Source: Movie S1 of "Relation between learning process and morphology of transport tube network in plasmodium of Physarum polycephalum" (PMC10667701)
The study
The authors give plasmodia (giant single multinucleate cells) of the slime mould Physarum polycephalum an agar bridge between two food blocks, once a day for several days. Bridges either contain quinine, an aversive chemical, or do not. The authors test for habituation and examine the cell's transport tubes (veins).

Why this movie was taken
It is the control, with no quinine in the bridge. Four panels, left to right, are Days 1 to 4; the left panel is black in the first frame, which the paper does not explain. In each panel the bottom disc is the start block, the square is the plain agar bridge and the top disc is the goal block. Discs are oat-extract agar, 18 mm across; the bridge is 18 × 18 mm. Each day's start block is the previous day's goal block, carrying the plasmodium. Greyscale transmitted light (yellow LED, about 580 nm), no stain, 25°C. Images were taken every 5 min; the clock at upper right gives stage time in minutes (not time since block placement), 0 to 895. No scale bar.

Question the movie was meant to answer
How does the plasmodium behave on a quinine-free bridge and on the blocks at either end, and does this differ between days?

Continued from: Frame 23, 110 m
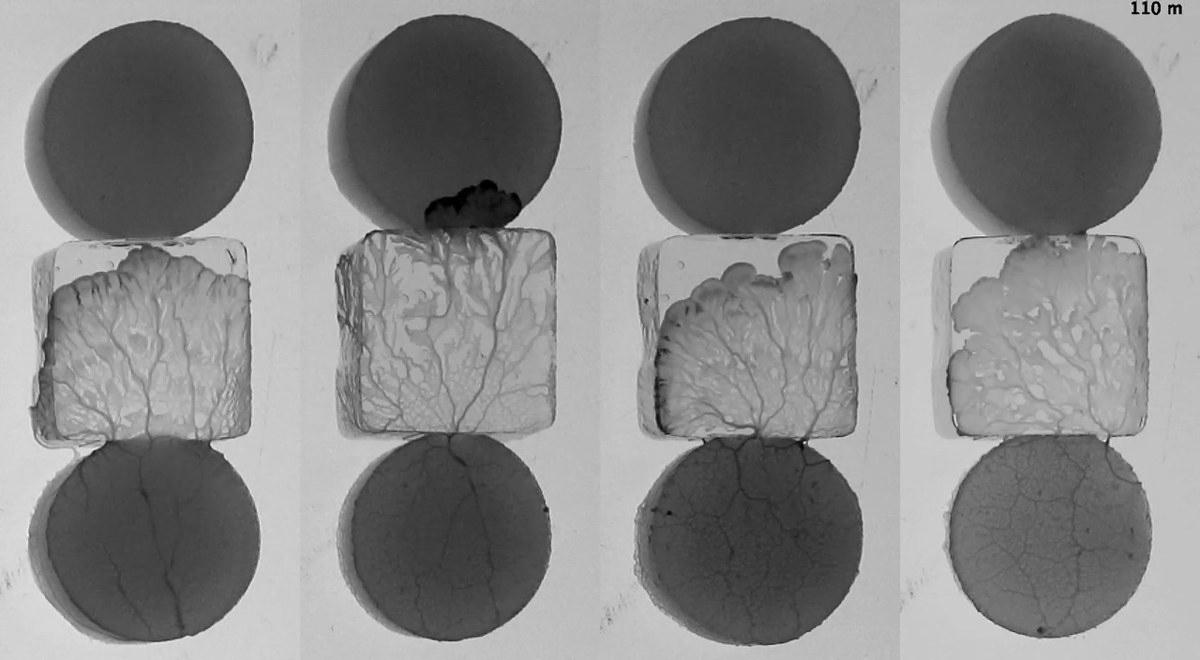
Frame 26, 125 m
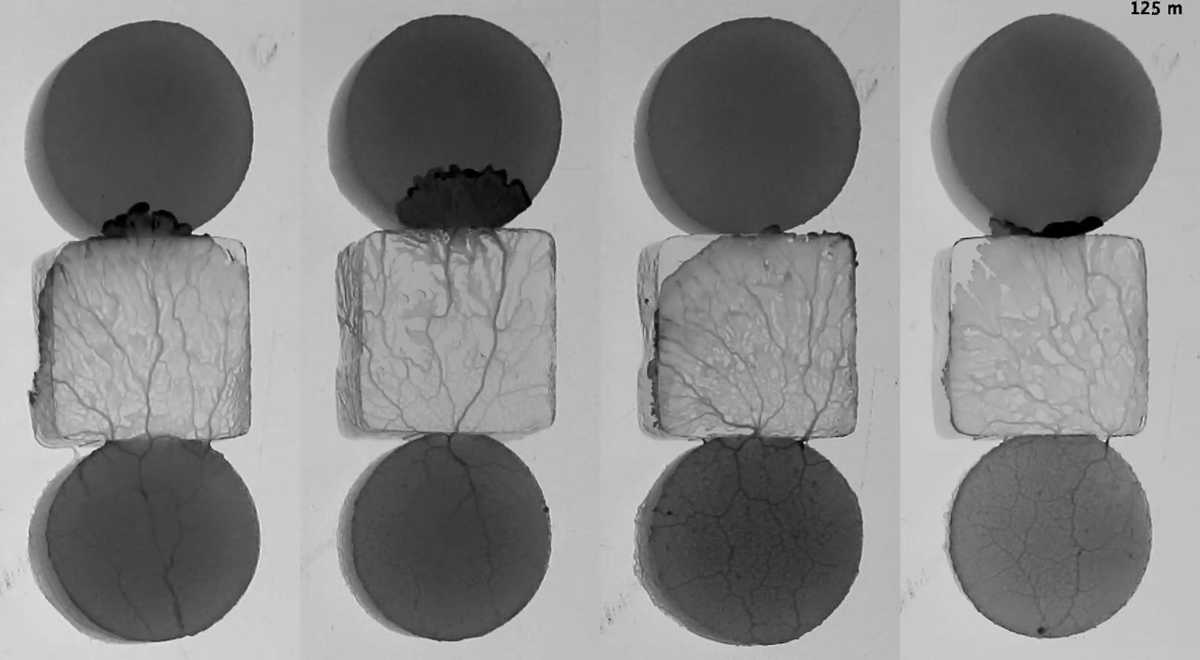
Days 1 and 4 now join Day 2 in colonising oat agar, and in both the protoplasm masses as it reaches food. Day 1's front touches the goal block by 115 m as a thin sheet, then swells into dense, rounded knobs forming a lobe about 7 mm wide and 2.5 mm deep. Day 4 shows small knobs at two contact points by 120 m, which become a dense strip. The repeat across three days favours food-triggered massing. However, Day 3 also builds dense knobs at a bridge corner away from the goal, so the agar edge probably contributes; only a small knob marks its goal contact by 125 m.

The Day 2 lobe gains only about 1.5 mm forward but 3 mm in width, while two bridge trunks stay bold and finer channels fade, supporting flow concentration. Its start-block trunk and Day 1's swell at 115 m and narrow by 120 m, so single-frame calibre is not remodelling. Goal arrival, like progress, does not follow day order.

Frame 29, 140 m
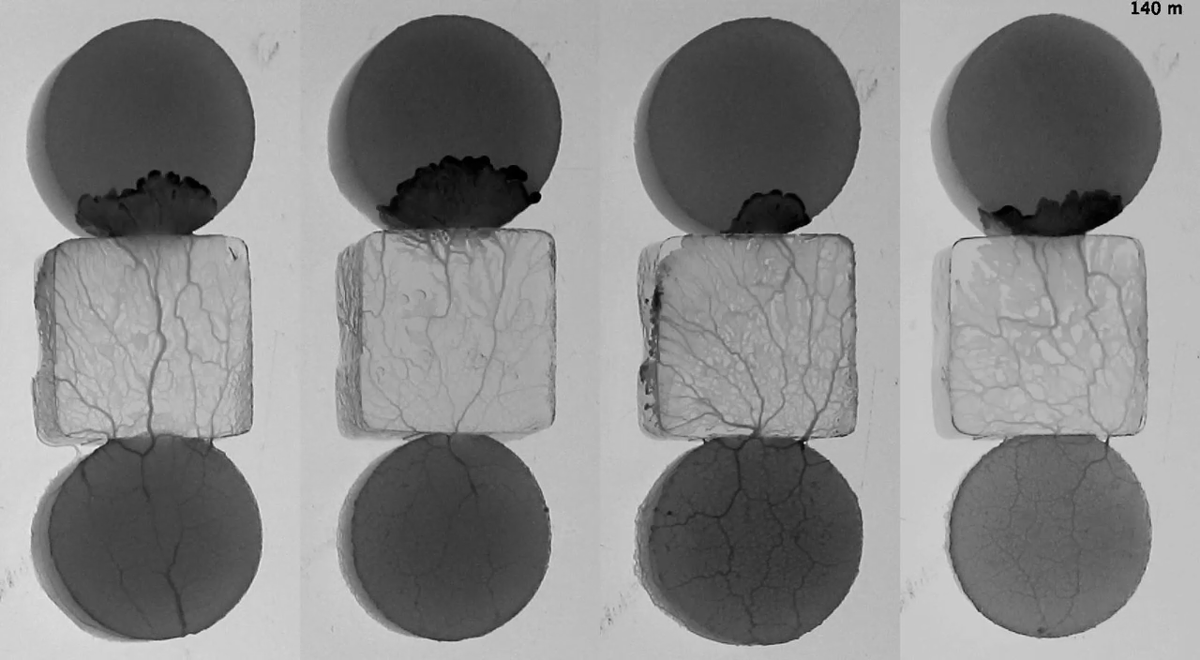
The cells on all four days are now established on oat agar, and protoplasm is probably being routed toward these new feeding fronts. Day 3's small knob grows into a scalloped lobe about 7 mm wide and 3.5 mm deep, while the dense knobs at its far bridge corner disperse and block veins darken, so the edge-held protoplasm was again a temporary store. Day 1's lobe widens to about 12 mm and deepens by 2.5 mm; Day 4's strip deepens similarly. Behind the dense rims, the Day 1 and Day 3 lobes become paler and streaked, so thick massing is giving way to thinner spreading.

Day 1's central bridge trunk thickens progressively, favouring remodelling under sustained flow over one passing peak. Day 4's sheet also resolves into bolder channels converging on the goal contact. Day 2 gains only about 1 mm forward as its larger bridge trunk and its block vein narrow, so my reading of flow concentration there was premature: inflow may be easing, or the trunk may be temporarily less full.

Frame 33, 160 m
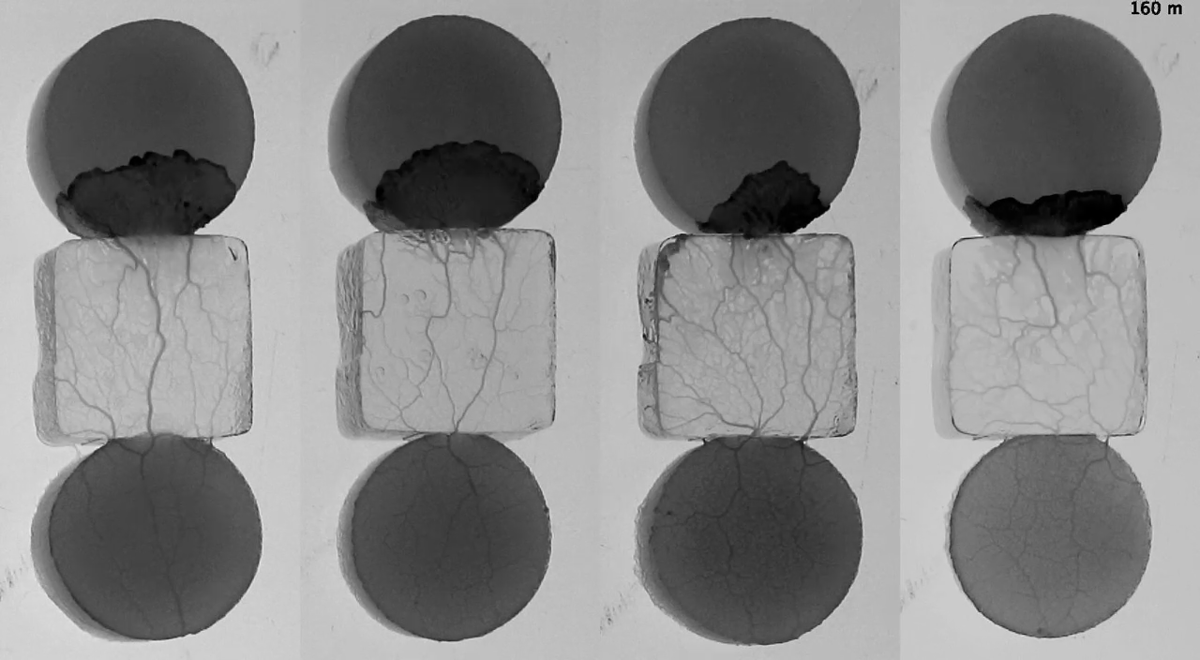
The cells are now supplying goal colonisation through fewer conspicuous bridge routes. On Day 3, the lobe first splits into dense fingers by 145–150 m, then broadens and fuses into a sheet about 11 mm wide and 2.5 mm farther forward, repeating on food the fingering seen on the bridge. Meanwhile, most knobs along the bridge's side wall dwindle, and veins leading there thin while the goal-directed pair persists. Side stores and block protoplasm are probably being drawn toward the goal, although fading block veins may also mean temporary emptying.

Day 1's central trunk remains strong as its side veins fade, and its lobe gains about 3.5 mm in width but under 2 mm forward. Day 2's trunks darken again at 155–160 m while finer channels stay faint, so the narrowing at 140 m was temporary and flow concentration is again plausible. Day 4's strip barely advances but becomes denser as its goal-end vein thickens and the bridge sheet pales, suggesting inflow outpaces spreading.

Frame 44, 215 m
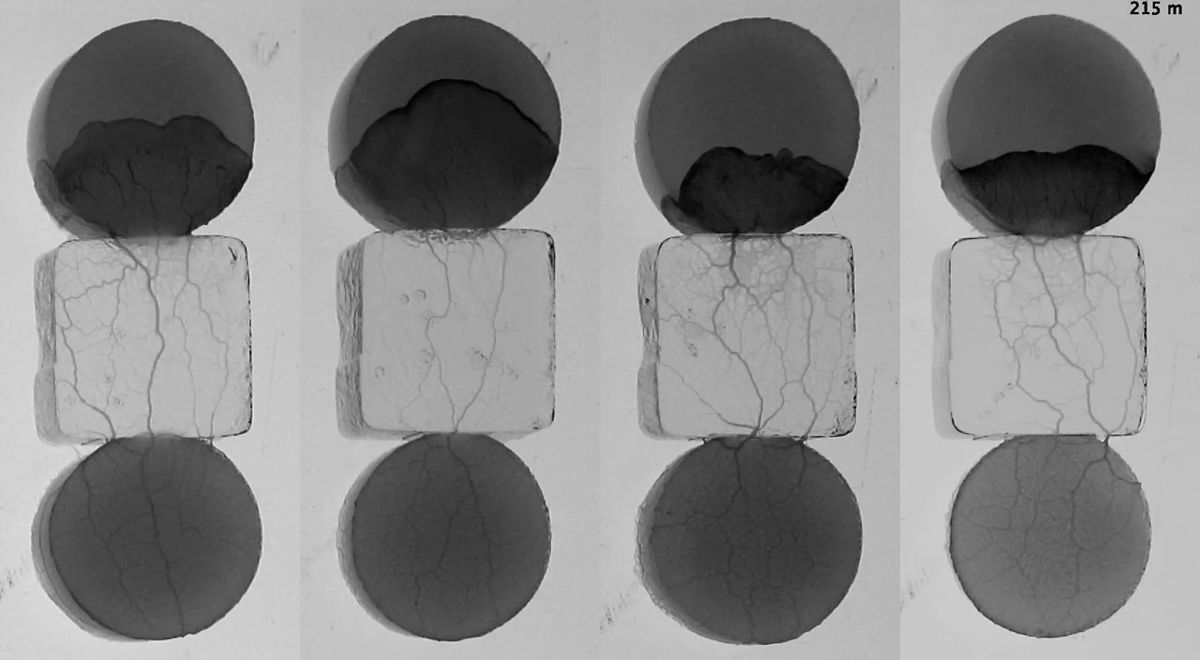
The cells are turning dense arrival lobes into broad feeding sheets while withdrawing side routes on the bridge. Knobby margins smooth first on Day 2, by 180 m, then on Day 4 by 190 m and Day 1 by 205 m; Day 3 stays knobby until after 205 m. The fronts gain about 5 mm on Day 2, 3 mm on Day 4 and 2.5 to 3 mm on Day 1, while Day 3 mainly widens, by about 4 mm. In other work, Physarum favours compact sheets on rich agar and branching ones on poor agar, so nutrients probably favour even spreading.

Day 4's bridge film clears from one side by 190 m, then a continuous trunk darkens from start block to goal. Protoplasm is probably being recycled from side branches as flow concentrates. Day 2 advances fastest while its trunks stay thin, so it is probably spending protoplasm stored in the lobe.

Start-block veins are clearer again on several days, favouring temporary emptying over loss. Smoothing does not follow day order.

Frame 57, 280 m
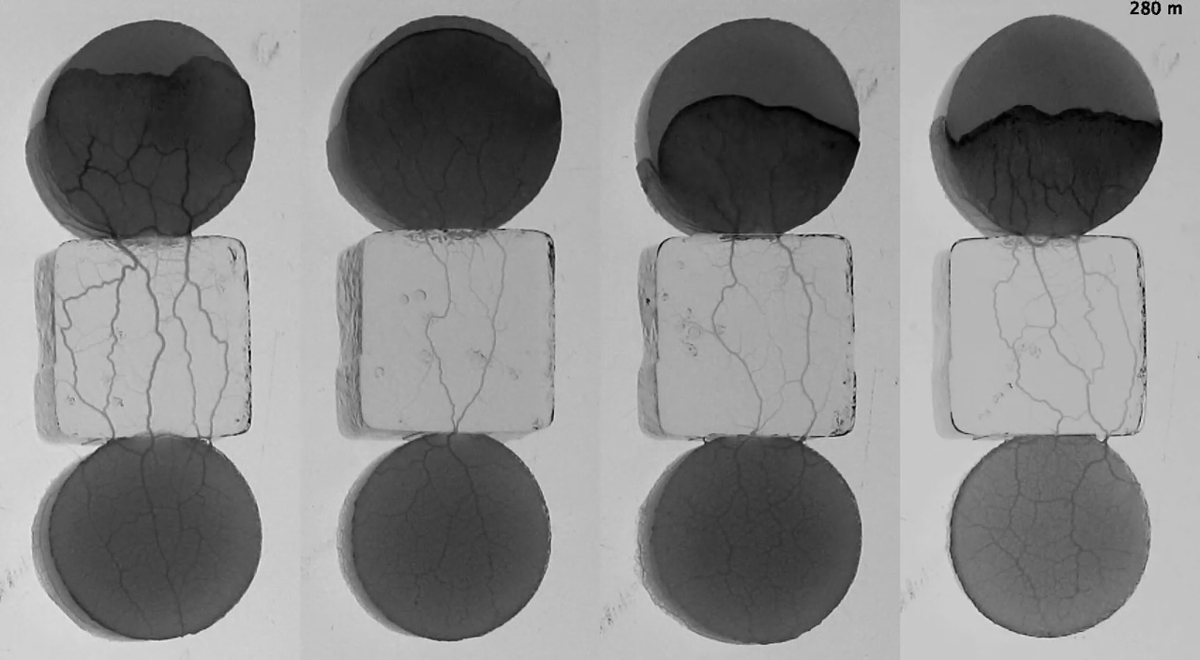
The cells are extending their feeding sheets over the oat agar while paring bridge transport down to a few trunks. Fronts gain about 4 to 4.5 mm on Days 1 to 3 and 3.5 mm on Day 4; Day 2 now covers nearly its whole goal block. Day 3's knobs round into a smooth dome by 280 m, so smoothing came late but still came, consistent with even spreading on rich food.

The fine meshes at the goal end of the bridge go at different times: Day 4's is mostly gone by about 245 m, whereas Day 3's is still complete at 250 m and thins away only by 280 m. Their loss, unlike the waxing and waning of the trunks, favours real pruning: Day 4's trunks thin by 260 m and refill by 280 m, as veins reappear in its goal sheet.

Day 1's smooth front turns knobby at 260–270 m, then its rim pales and slows as goal-sheet and bridge veins darken together. Protoplasm probably shifts from rim into veins, though flow direction is unseen. Its side veins darken too, so my reading that they were being withdrawn was wrong.

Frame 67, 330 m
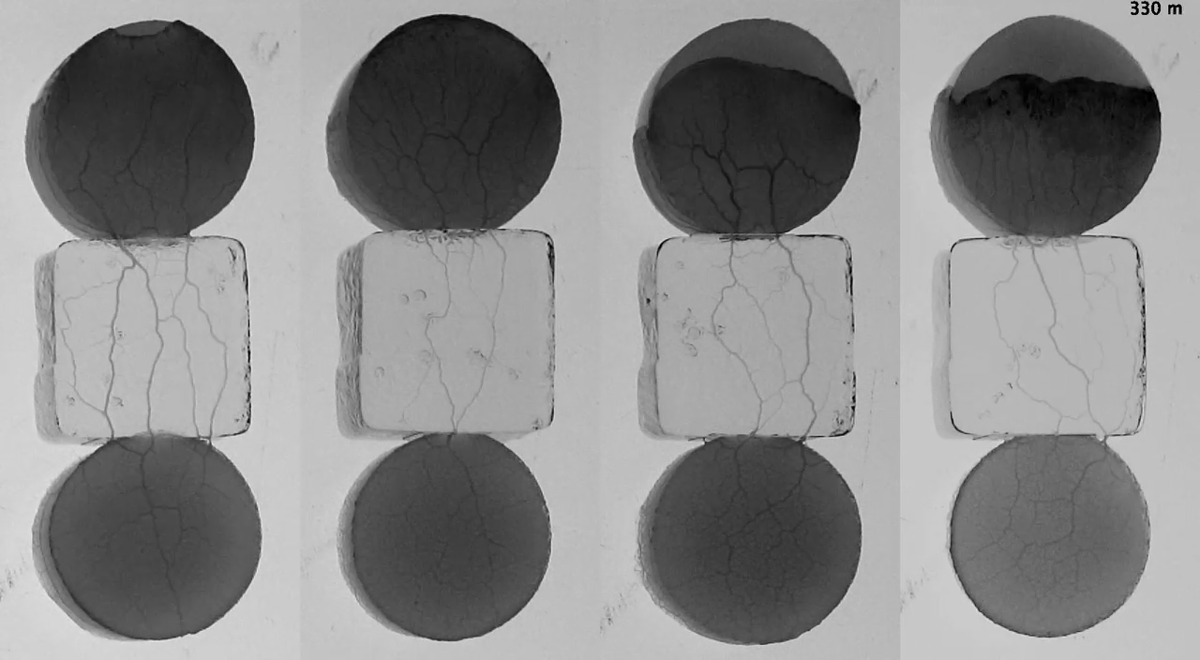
The Day 2 cell, having run out of new oat agar, is reorganising its feeding sheet into a vein network. Its front reaches the far margin by 290 m and thickens there briefly. Veins then darken through the sheet from 315 m, joining into loops by 330 m as the bridge trunks thin. Probably, inflow has eased and circulation within the sheet is replacing expansion.

The other fronts gain roughly 3 mm. Day 1 now covers nearly its whole goal block. Its goal veins alternate between clear and faint several times as the front moves on, so the rim-to-vein shift I described at 280 m was probably one phase of repeated exchange; sparse sampling of contractions could also produce it.

Day 3's dense rim pales by 305 m as veins near the bridge darken, while the sheet keeps spreading. On Day 4, dense clots appear behind the front from 320 m, suggesting local massing. Its bridge side veins fade steadily around a persistent trunk, favouring pruning there.

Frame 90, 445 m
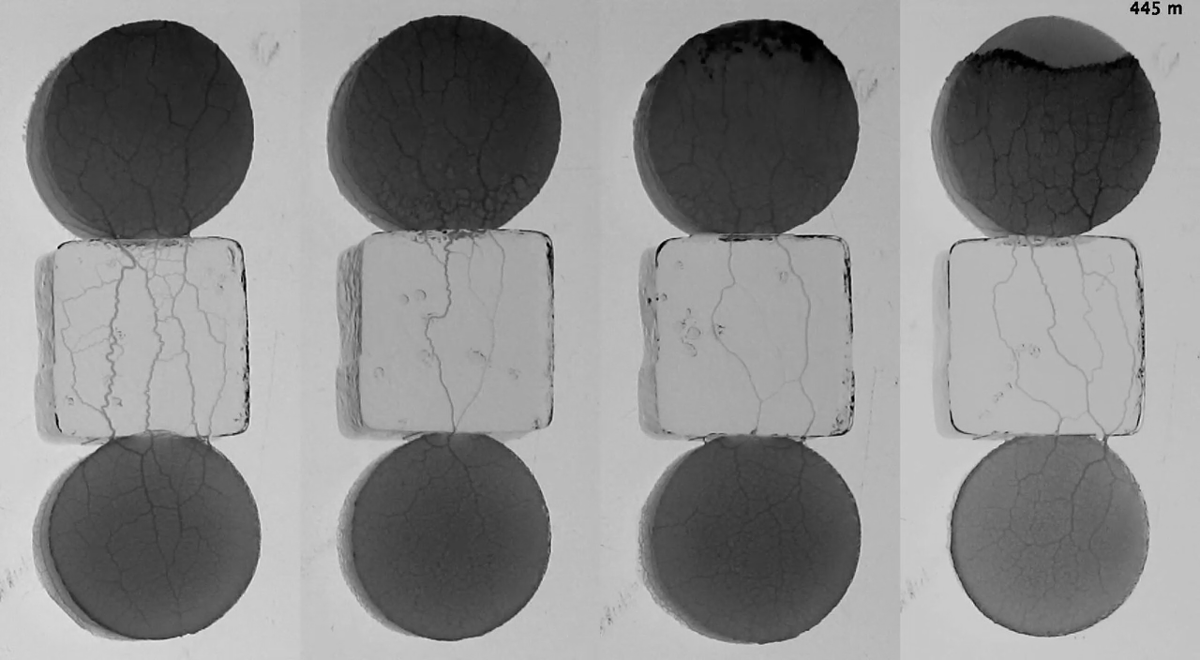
With little uncolonised oat agar left on Days 1 to 3, the cells are shuttling protoplasm within an established network. Day 2's goal veins disappear by 350 m, return by 390 m and fade partly before returning again, so my earlier reading of lasting reorganisation into a vein network was premature. By 445 m its sheet beside the bridge contact has broken into a fine mesh of dense strands around pale patches, while one bridge trunk thickens and kinks; protoplasm is probably leaving the film for these strands.

Day 1 masses a dense rim against a last sliver of bare agar at 355–375 m, then the rim thins and the sliver closes only at about 420 m. Its long bridge veins become wavy by 390 m and stay so, while fine side branches multiply. The one I followed is no fuller than at 300–315 m, when it was straighter, so filling and buckling alone explain this poorly; active contraction or local bulging are alternatives. Renewed branching contradicts one-way pruning.

Day 3 fills its block by 425 m, then masses dense clots at the far margin as its veins fade. Day 4's front advances, mostly on its flanks, until about 395 m and then stalls. Its veins fade as the dark zone behind the rim broadens, then return as it narrows, supporting rim-vein exchange.

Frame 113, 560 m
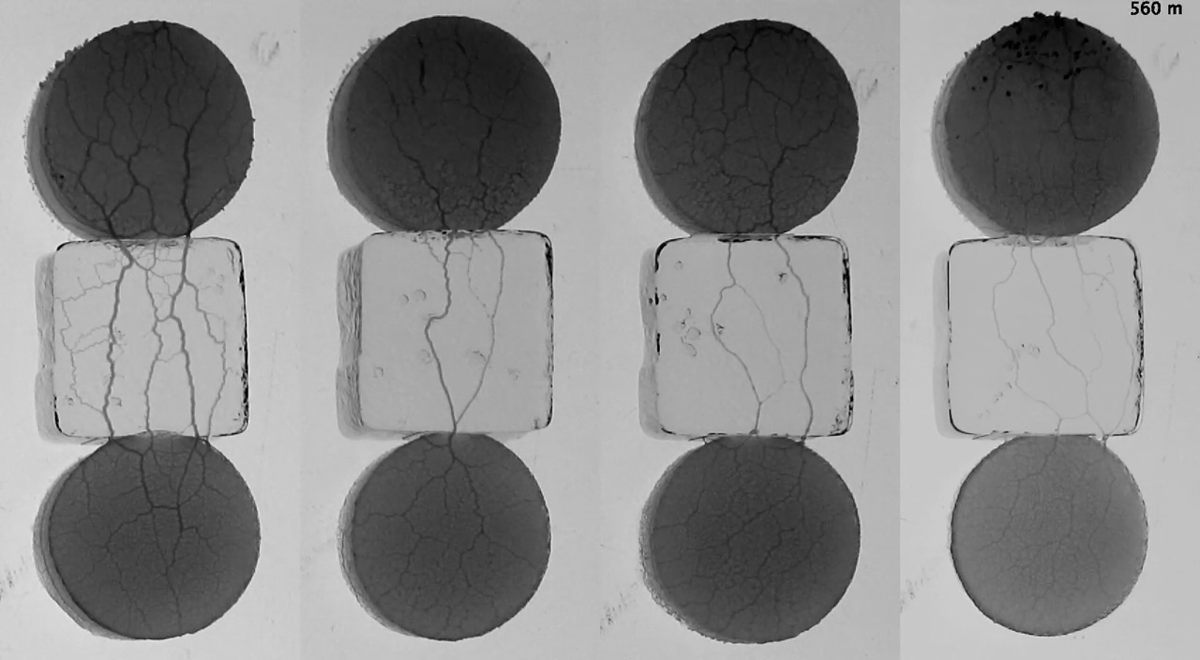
The cells, now running out of fresh oat agar on every day, are moving protoplasm between margins and veins, and Day 1 is starting to probe beyond its food. Day 4's stalled front moves again from about 460 m, and its lagging centre covers the last 4 mm or so of the goal block by about 510 m, leaving a band of clots where the earlier rim stood. Dense clots and rim lobes then form at the far margin by 560 m while its bridge veins stay thin. Day 3 did the same earlier, but its clots disperse by 485 m as goal veins darken, so margin clots are probably temporary stores left when outgrowth is blocked.

Day 1's bridge and goal trunks thicken by 485 m and stay bold; knobs then line its far rim from 500 m, consistent with sustained supply to new outgrowth, though direction is unseen. Its bridge veins become smoother as they thicken, further evidence that filling alone does not make them buckle.

Day 2's trunks fade by 485 m and return by 540 m, without any front re-entering the bridge.

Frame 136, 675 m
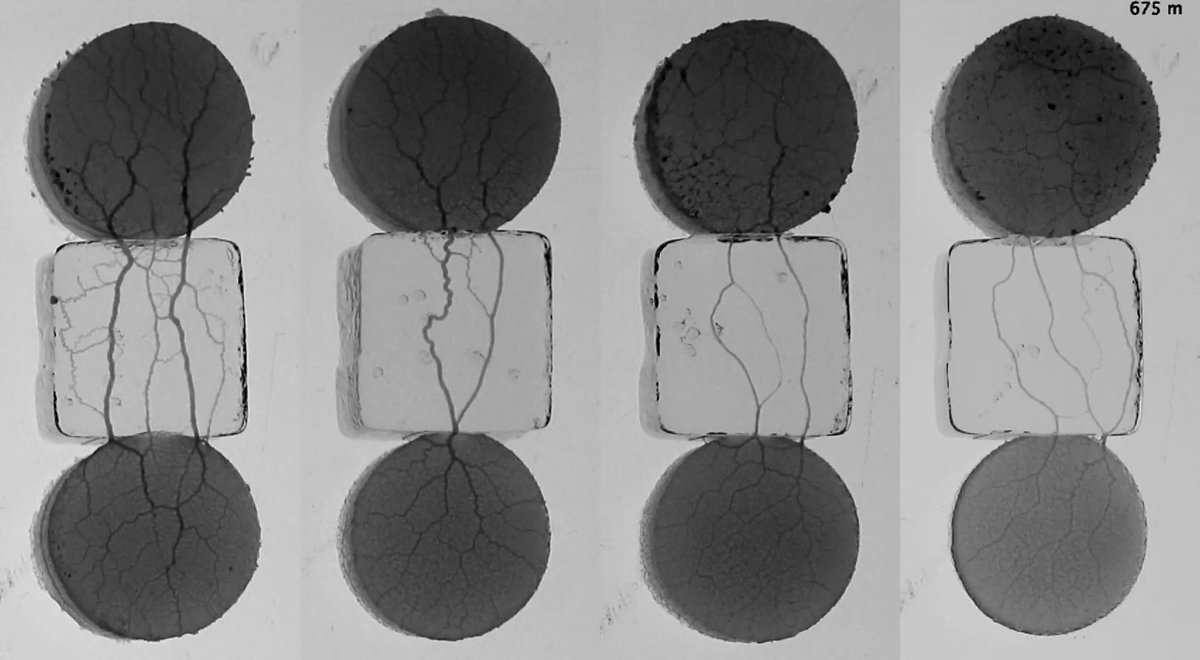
The cells, with no fresh oat agar left, keep moving protoplasm between temporary stores and veins. Day 3 shows this best: its goal veins fade by 580 m, clots gather near one flank by 600 m, and by 655 m a dense mass lines that margin, joined to the trunk by a newly bold vein. By 675 m the mass and vein have shrunk while knobs rise on the opposite flank. Pressure probably drives protoplasm toward softer cortex, though its direction is unseen.

Day 4's far-margin clots give way to clots scattered over the goal block by 620 m, which then dwindle as bridge veins thicken, consistent with temporary stores.

Day 1's two main trunks stay bold while the middle one thins, favouring flow concentration. Its outgrowth waxes and wanes: rim knobs and pale lobes spread beyond the goal block to about 6 mm² by 640 m, then shrink to about 2 mm², although a row of knobs remains along the flanks. Clots also appear along its start-block margin at 640–665 m and then dwindle. Day 2 pushes small lobes past its goal margin too, first near 580 m and again at 675 m. Probing therefore recurs without yet lasting. Day 2's trunks also thicken, but one grows wavier while Day 1's smooth, so filling alone does not explain waviness.

